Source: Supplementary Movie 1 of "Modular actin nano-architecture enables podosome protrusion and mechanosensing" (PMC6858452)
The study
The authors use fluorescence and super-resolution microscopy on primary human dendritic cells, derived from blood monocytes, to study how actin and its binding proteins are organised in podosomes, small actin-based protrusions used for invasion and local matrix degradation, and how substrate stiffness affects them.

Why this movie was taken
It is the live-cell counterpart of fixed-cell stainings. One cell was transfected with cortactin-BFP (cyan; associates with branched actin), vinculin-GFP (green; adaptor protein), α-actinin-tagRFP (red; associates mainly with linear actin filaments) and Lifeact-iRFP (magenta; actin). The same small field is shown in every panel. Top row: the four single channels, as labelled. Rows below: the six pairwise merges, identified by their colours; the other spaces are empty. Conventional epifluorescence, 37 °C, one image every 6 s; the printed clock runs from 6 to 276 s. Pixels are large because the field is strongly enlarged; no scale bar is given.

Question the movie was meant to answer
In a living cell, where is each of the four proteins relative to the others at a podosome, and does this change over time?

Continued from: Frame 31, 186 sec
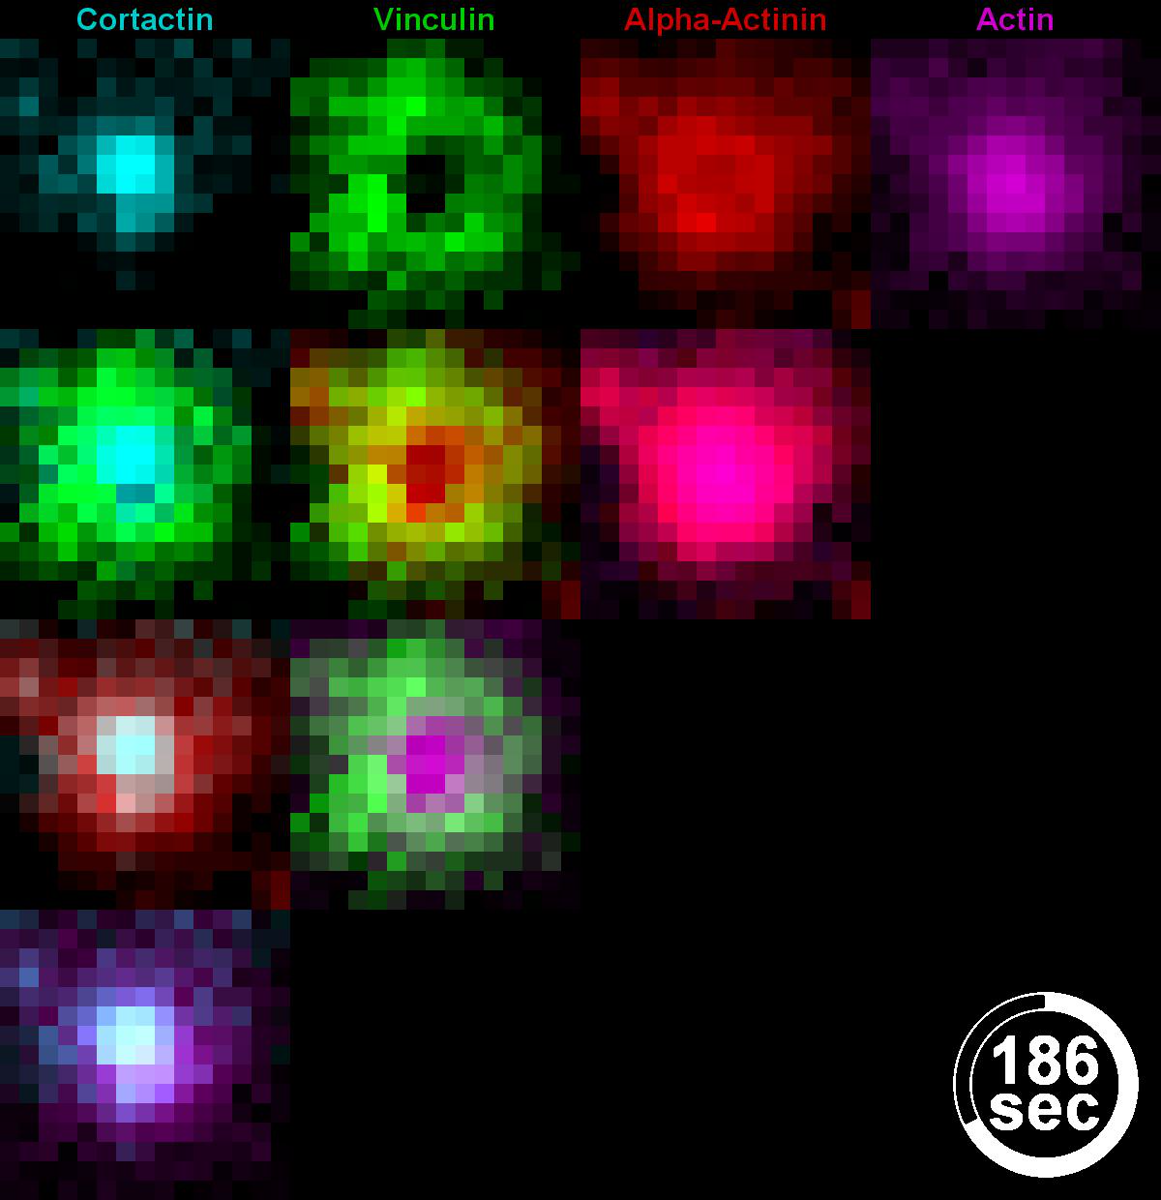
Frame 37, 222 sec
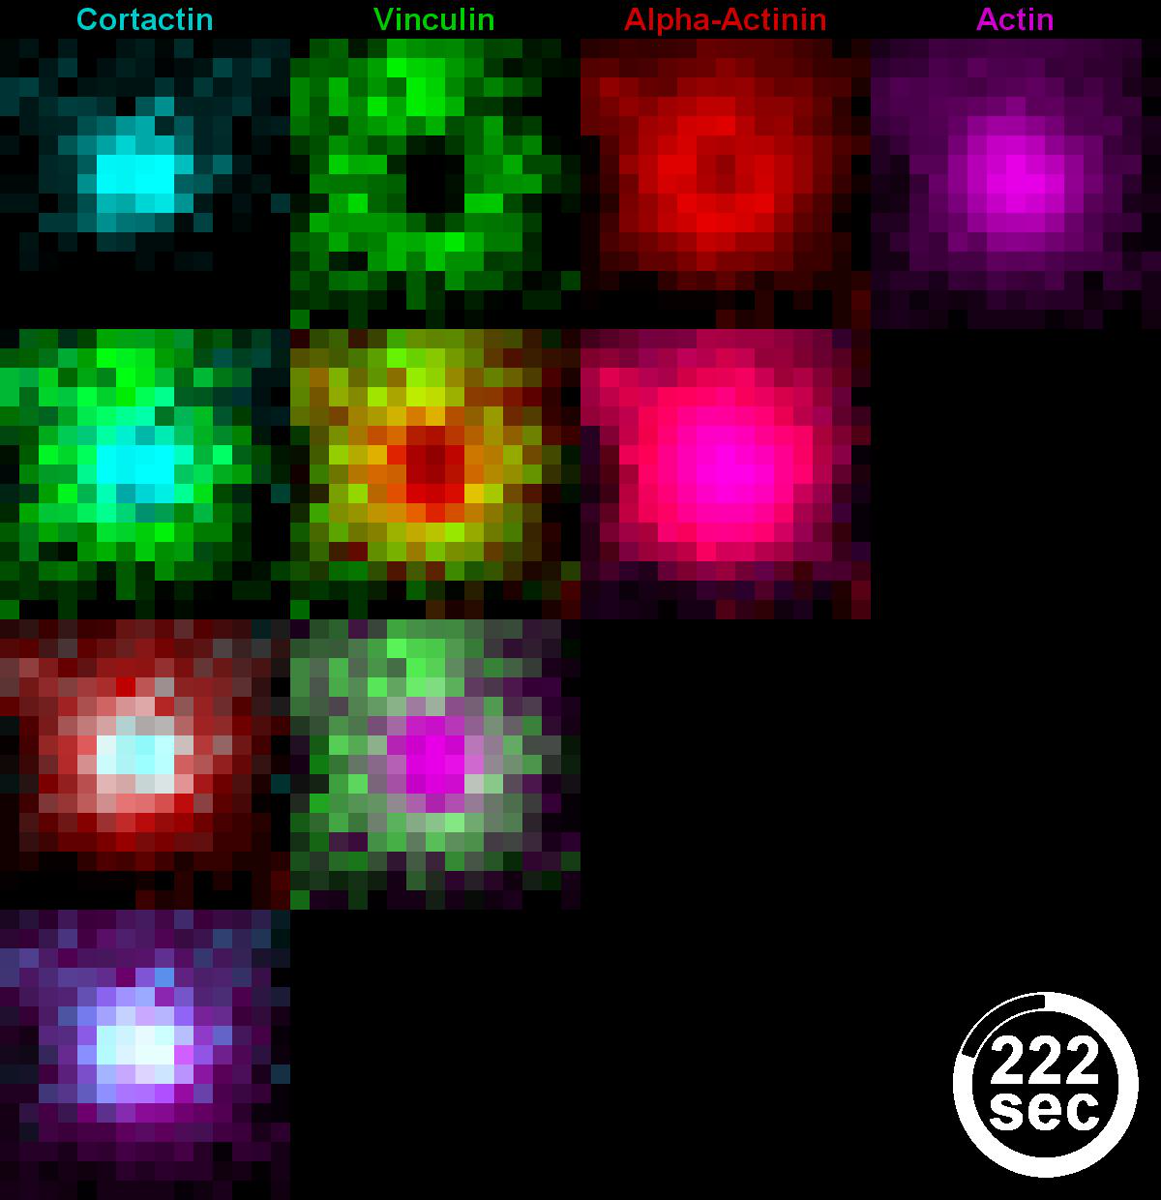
The podosome now resolves into three nested zones: a branched-actin core, a shell of linear filaments and an outer adhesion ring. A central α-actinin dip appears from about 192 s and deepens, leaving a small hole by 222 s that lies within the actin core and the vinculin gap. α-Actinin at the centre stays nearly level while that around it rises by about a sixth, so the hole opens mainly because linear filaments are added around the core, not because many are removed from it. Actin itself brightens there, so the dip reflects different filament organisation, not actin loss. Cortactin broadens gradually to cover this centre, probably as Arp2/3-built network enlarges and leaves little room for α-actinin-crosslinked filaments. Since epifluorescence blur tends to fill such a hole, the true separation may be sharper; a cap of α-actinin above the core, as seen in phagocytic podosomes (PMC9329332), could also contribute to the remaining signal.

α-Actinin is strongest between cortactin and the bulk of vinculin, placing linear filaments where they could transmit core force to integrins. Vinculin withdraws from the inner margin, widening its hole, while the ring beyond holds roughly level: outward adhesion growth has paused, and the ring is being fitted around a bigger core.

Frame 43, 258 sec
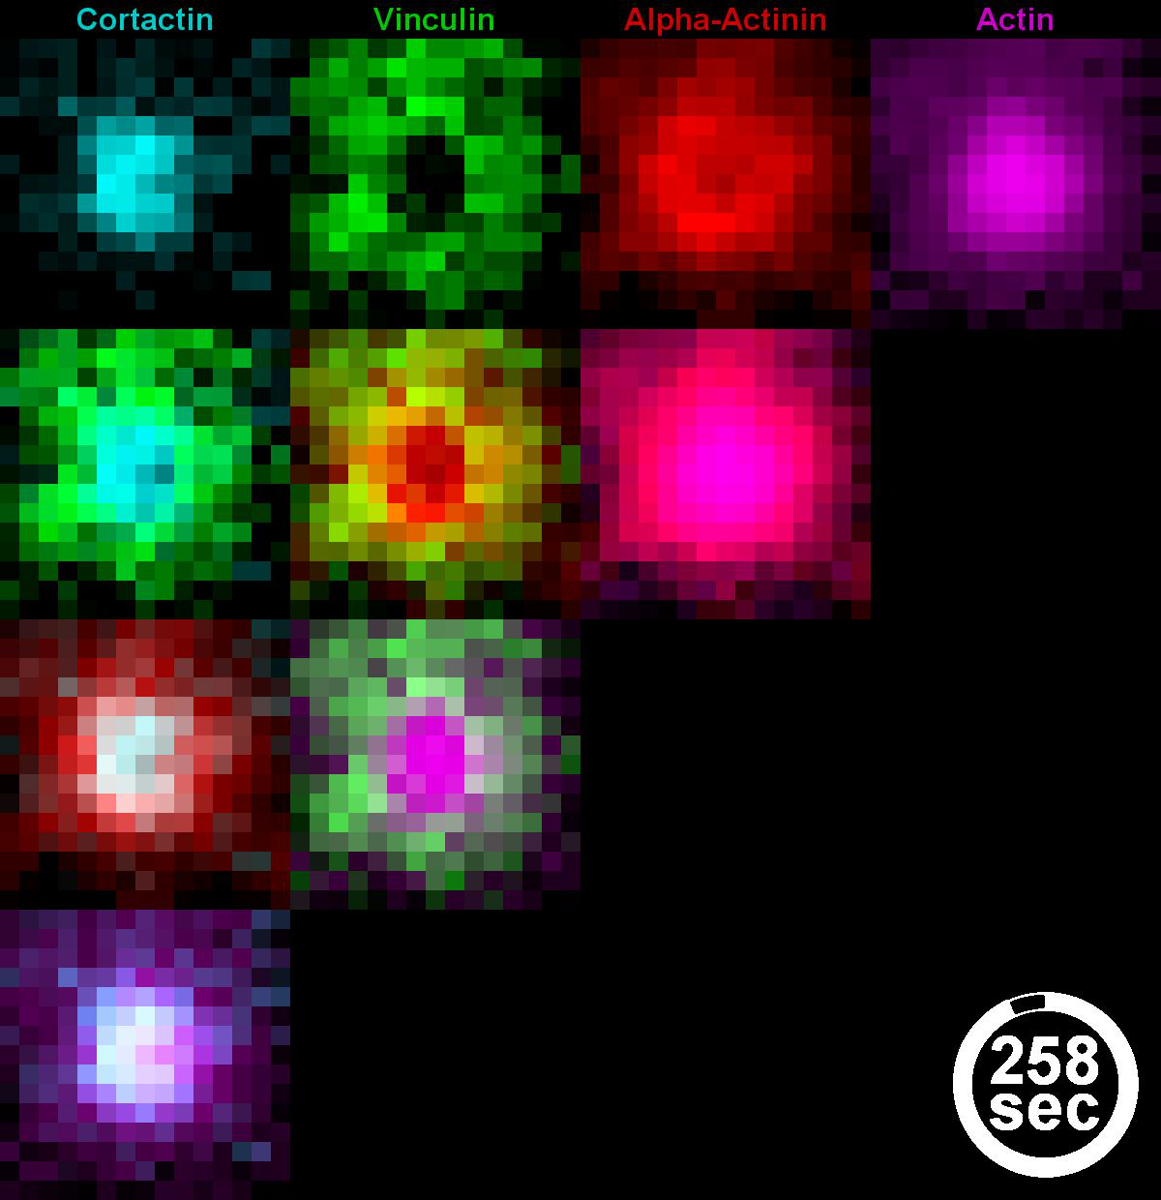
The podosome keeps its three zones in place while its actin networks still grow slowly: total actin rises by roughly a tenth and α-actinin a little less, whereas vinculin is level. Core assembly therefore still slightly exceeds disassembly, although the fast outward growth of the ring is over. Cortactin varies from frame to frame, and its peak is lower at 258 s, yet it covers a slightly larger area with no loss of total signal. The branched network is thus probably spreading rather than being dismantled. Cortactin's centre stays slightly offset from actin toward the side structure, as it has been since the core formed, which a small registration offset between channels could produce.

Vinculin is strongest on different flanks at different times, with the earlier rich flank prominent again at 258 s, but the ring never breaks. This fits ongoing exchange: in dendritic cells and macrophages, podosome components turn over continuously, and vinculin density fluctuates with myosin IIA contractility (PMC5062568). Some of the patchiness may simply be noise in a weak signal.

α-Actinin still peaks around the core, but its central dip, deep until about 246 s, is shallower by 258 s as the centre brightens. Linear filaments may be reaching over or into the centre, although blur and noise could produce the same change.

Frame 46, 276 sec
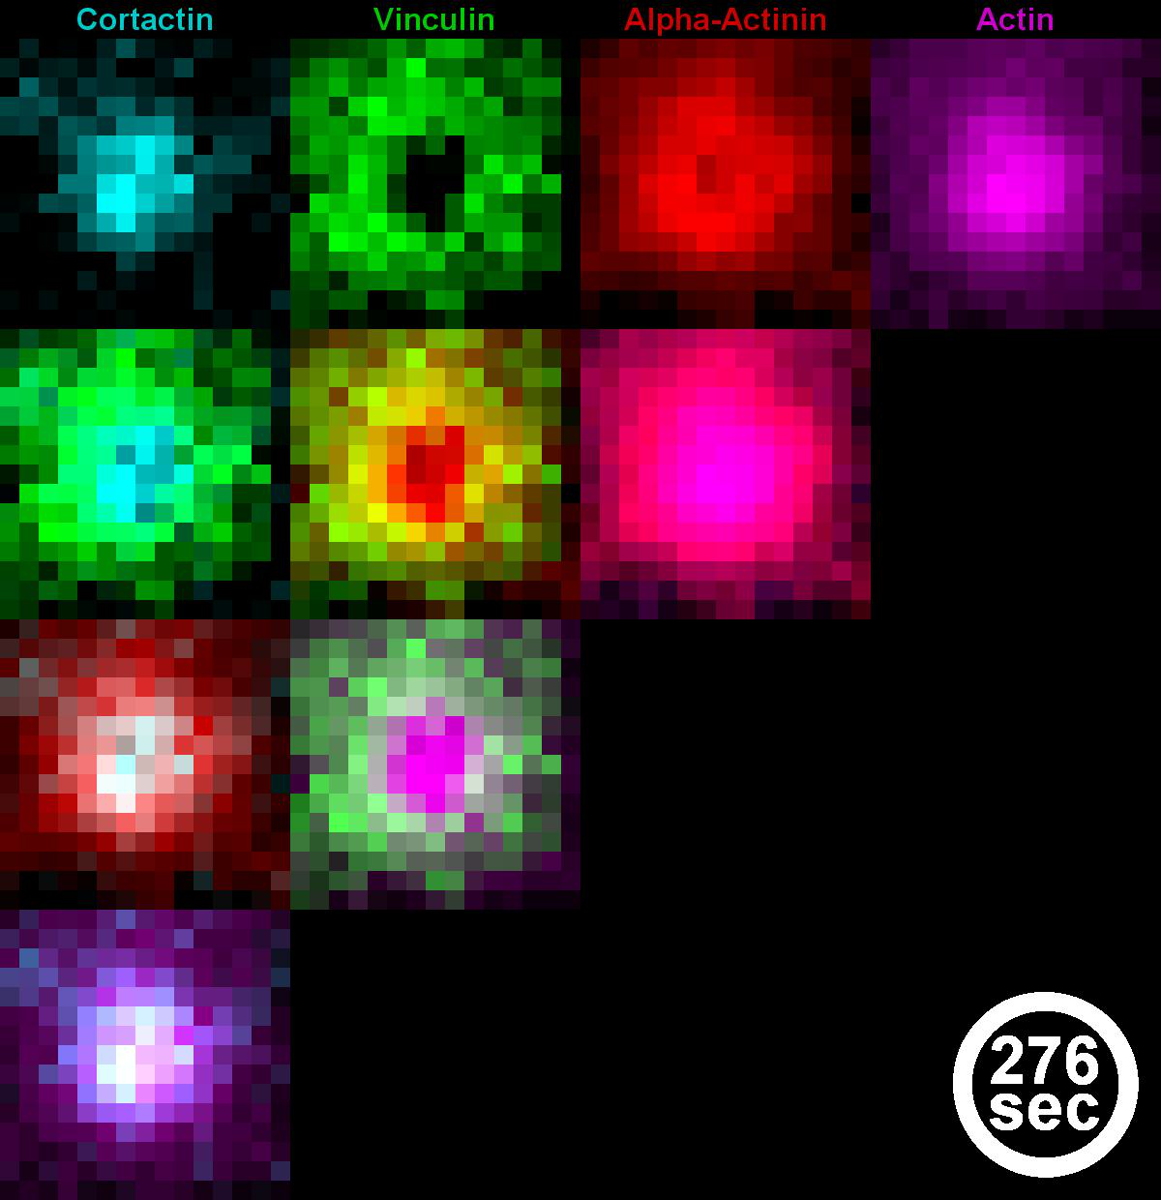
The podosome ends the movie strengthening again rather than at rest. Between 258 and 276 s vinculin rises by about a fifth, mostly from 264 s, and α-actinin and actin by about a tenth each, while cortactin shows no net gain. The ring brightens on nearly every side, fills slightly inward around its hole and stays strongest on the flank that was rich before. Adhesion and linear-filament zones are therefore growing together, as expected if tension on radial filaments recruits more vinculin, although nothing here reports tension. Cortactin becomes uneven and its peak drops by 276 s after recovering at 264–270 s, which is fluctuation rather than a clear loss of core.

α-Actinin keeps a central dip, so linear filaments have not refilled the core. Some of the added α-actinin and actin lies beyond the ring, so slow settling of the cell or a small focus change could contribute. In other dendritic cells, podosome actin and vinculin oscillate together with a period of minutes (PMC10202956); this rise could be one phase of such a cycle, but the movie is too short to tell.

In this one podosome, the zones emerged during growth and then persisted: cortactin-rich core, α-actinin around and overlapping it, vinculin outermost. Disassembly of this podosome was not recorded.

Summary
A podosome pushes on the substrate with an actin core, here marked by the branched-actin protein cortactin, while radial filaments carry the counter-force to integrins in the surrounding ring (shown in macrophages, PMC9253342). This movie follows one podosome from assembly through maturation. At 6 s the middle of the field is nearly empty apart from a taper of α-actinin. A faint α-actinin focus with weak vinculin and actin gathers there by 42 s; vinculin peaks at the centre at 54 s and actin condenses from about 60 s. Cortactin, faint from 54 s, becomes distinct at 66–72 s, probably as Arp2/3-built network accumulates. Vinculin then leaves the growing core and closes into a ring with a clear hole by about 132 s. Until 186 s the outer zones widen faster than the core. α-Actinin levels off at the centre from about 162 s, and as it continues to rise around, a central dip opens from about 192 s and is deep between 216 and 246 s. Vinculin is level from about 190 to 258 s while actin and α-actinin still rise slowly; from 264 s vinculin, actin and α-actinin all increase again, so no steady state is reached. Meanwhile the corner podosome loses vinculin from about 24 s, then cortactin and actin from about 80 s, then α-actinin, and is nearly gone by 150 s, probably by disassembly.

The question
The movie answers it partly. Cortactin overlaps the actin core, α-actinin covers the core and extends around it, and vinculin lies outermost with a hole at the actin maximum (150, 222 and 276 s). The arrangement does change: vinculin starts at the centre (54 s), the zones are only partly separated at 78 s, vinculin's hole is established by about 132 s, and α-actinin's central dip appears from about 192 s. The order then persists while amounts change. Vinculin outside the core is clear. Whether α-actinin is truly excluded from the branched core is not, because the dip is shallow and variable, pixels are few, and epifluorescence mixes heights, including any α-actinin cap above the core. Only one complete podosome was followed.

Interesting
First, α-actinin and vinculin gather before both actin and cortactin: at the centre, α-actinin reaches half its later level at about 84 s, actin at about 108 s and cortactin at about 120 s. Linear filaments and adhesions might seed the core, but unequal probe sensitivity and display settings could explain part of the lag; low to moderate confidence. Swapping fluorophores, TIRF imaging of many births and acute Arp2/3 inhibition would test it.

Second, α-actinin's hole opens about two minutes after the core forms, and it does so by accretion around a centre whose α-actinin stays nearly level, not by marked loss from it. The branched core may exclude newly added α-actinin-linked filaments, rather than displace old ones. I am moderately confident in the delay and the accretion, less in the cause. Live super-resolution imaging in three dimensions, with α-actinin photobleaching recovery in core and shell and Arp2/3 inhibition after maturation, would test it.

Third, the corner podosome loses about half its vinculin by 60 s while its actin core is nearly intact, then the core, and α-actinin last, the reverse of sliding out of view, which should take the core before the near flank of the ring. Adhesion release may precede core collapse, and linear filaments may outlast both; low to moderate confidence, since it is cut off. Wider-field tracking of many disassemblies, with tension or traction readouts, would test this, and photoactivating α-actinin would show whether its material reaches the new podosome.

